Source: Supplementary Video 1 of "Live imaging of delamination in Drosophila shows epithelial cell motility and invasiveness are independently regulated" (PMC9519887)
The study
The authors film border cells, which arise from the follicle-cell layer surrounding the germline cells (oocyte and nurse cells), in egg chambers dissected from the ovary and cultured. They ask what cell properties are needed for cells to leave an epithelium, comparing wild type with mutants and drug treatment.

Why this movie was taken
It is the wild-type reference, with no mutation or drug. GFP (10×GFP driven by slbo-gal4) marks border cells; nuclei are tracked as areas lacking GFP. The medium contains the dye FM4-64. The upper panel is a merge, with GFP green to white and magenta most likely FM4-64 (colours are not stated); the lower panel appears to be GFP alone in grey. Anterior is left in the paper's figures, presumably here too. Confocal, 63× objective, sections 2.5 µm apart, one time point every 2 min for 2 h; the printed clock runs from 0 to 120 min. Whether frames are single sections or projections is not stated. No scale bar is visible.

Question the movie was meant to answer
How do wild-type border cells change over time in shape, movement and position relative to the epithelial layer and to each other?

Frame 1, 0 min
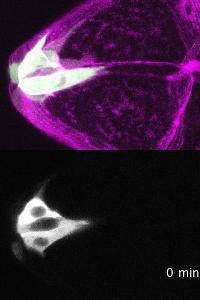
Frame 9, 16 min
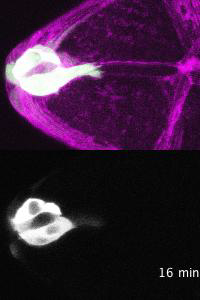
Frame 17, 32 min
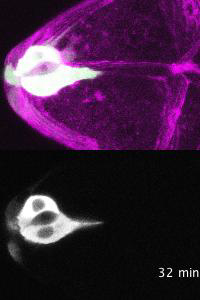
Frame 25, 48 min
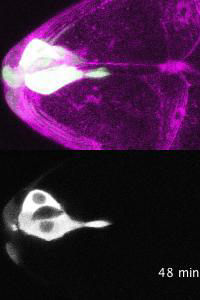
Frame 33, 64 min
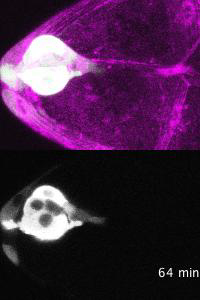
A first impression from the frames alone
Both successive leaders are dimmer for slbo-driven GFP than a non-leading neighbour. Seen: in the grey section the first leader is greyer than the cell near the side wall until about 50 min. It becomes as bright as that neighbour around 54-60 min, when its protrusion collapses and it rounds up. The cell that takes over is dimmer still and stays so in the combined sections. Inference: leadership may go with lower or later slbo-gal4 activity. Alternatively, an extended cell is thinner and looks dim, then brightens on rounding as cytoplasm returns to the body. The second leader's persistent dimness fits thinness alone less well. One chamber gives only two leaders.

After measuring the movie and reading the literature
One front border cell carries less GFP
In one fly egg chamber, the cell that ends up leading a migrating group shows less than half of its neighbours' fluorescent label, and a dim cell was already at the front beforehand, but leaders in other egg chambers are not consistently dim.

What could not be tested comes first. No volume marker, no unclipped stack and no Slbo stain exists in these files, and there is only one wild-type movie. Why a leader is dim is therefore inference.

Border cells are recruited by a signal from the polar cells, and slbo-gal4 reports that recruitment. The first reader saw that two successive leaders carried less slbo-driven GFP than a neighbour and asked whether low or late slbo activity goes with leadership. In this chamber one leader of two is clearly dim.

That is the second. In the section its cytoplasm beside the nucleus stays at 78-119 grey levels for 52 minutes, against 241-252 in the partly clipped cells behind. The dimness is not confined to a thin tip. It rises somewhat in the last ten frames. The projection adds what the section hides: a dim cell already lay at the upper front in the earliest frames. Identity is firm from about frame 22 and inferred before. A non-leading cell just behind it is also greyer than the rest, so low GFP is not special to the leader even here.

The first leader is only 6-10% below its neighbour while it protrudes, and that neighbour is at the display ceiling in every frame. The gap shrinks slowly, with a late step, and ends where both clip. GFP build-up, also seen in an epithelial cell, plus some rounding would be enough; true equality is unknowable.

Other chambers give mixed evidence. For the idea: in guidance-deficient Video 8 the front is 3-15% below the rest in 10 of 11 sampled frames, and in wild-type Fig. 1A the front looks greyer at 48 and 96 min, though not at 120. Neutral: Video 7 (6 of 11), saturated Video 6, and shg Video 5, where the protruding cell is brighter than its flanks but dimmer than the rear cell. Against: the wild-type cluster of Figs 3A and 1C, whose dim cell ends at the rear behind a bright leader. Cells also differ in slbo mutants where none leads.

The paper probably shows this chamber in Fig. 2A, dim front cell included, without remark. Graded STAT input is an established idea, and the nearest paper I opened links intermediate cells to trailing.

The ordinary reading is variation in driver activity, with one low-expressing cell that happened to lead. What survives is modest: in one chamber, low reporter level did not bar a cell from leading. Slbo staining and a ubiquitous volume marker, scored by leader position in many chambers, would settle the rest.

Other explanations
1. Leadership goes with low or late slbo activity (about 15%). For: this chamber; Video 8 weakly (10 of 11 frames); Fig. 1A at 48 and 96 min by eye. Against: bright leader with dim trailing cell in wild-type Fig. 3A/1C; Video 7 without a trend (6 of 11); Fig. 1A bright at 120 min; the paper finds slbo mutants make no protrusions, though that is about loss, not moderate differences.
2. Thinness or partial filling of the section (about 10% as sole cause for the second leader; likely for tips, for Fig. 1A and for part of Video 8). Against for the second: dim beside its nucleus in a 14-21 px tall region for 52 min.
3. Rounding brightens the first leader (about 25% as a contributor to that cell). For: a step at frames 29-31. Against: the gap shrinks from 0.90 to 0.94 while still protruding; the end is clipped.
4. Bleaching, depth, display scaling. Bleaching unsupported. Clipping distorts every bright-cell comparison; display linearity is unknown. Depth alone does not explain dim and bright cells in one section.
5. A non-border cell. Its level matches polar and epithelial cells, but it moves and protrudes with the cluster and is separate from the central dark region; a late-recruited follicle cell fits the best explanation.

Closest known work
Nearest: PMC7401978 (opened at passages): polar-cell Upd is predicted to form a gradient inducing graded STAT; cells with intermediate STAT can become motile or stationary; with abnormally high STAT, more intermediate border cells trail. Same: neighbours differ in the input to slbo. Differs: no reporter level by leader; intermediate cells are linked to trailing. Left as new: one example of a low-reporter cell holding the lead.
PMC9974129 (opened at passages): STAT dose sets border-cell recruitment. Differs: no leader comparison in passages read.
PMC5382290 (opened at passages): single-cell 3D behaviour; slbo-Gal4 used as a marker in passages read.
PMC4938652 (opened): no match for trailing, leading, lead cell, slbo-GAL4 or rear of.
PMC9519887 (source): GFP is a marker only in passages read. The literature search covers only the openly licensed part of PubMed Central, by title and abstract.

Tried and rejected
First leader/neighbour segmentation: neighbour region cropped and included polar-cell edge; replaced by a check. Front-versus-rest score: 'front' can take in thin edges or more than one cell; in shg (Video 5) the mask often covers only part of the cluster, so that score is not used. On review I corrected three readings: Video 8's deficit is persistent (10 of 11 frames), not transient; the shg leader is brighter than its flanking cells but not than the rear cell; Video 6 is saturated and no counter-example to small differences. Epithelial trend in frames 1-20 includes cluster pixels and was dropped. The saturated upper panel gives no volume-normalised GFP, and bright GFP saturates red too. Seven searches gave no report of leader reporter brightness. All 40 calls are used, so no missing test could be added.

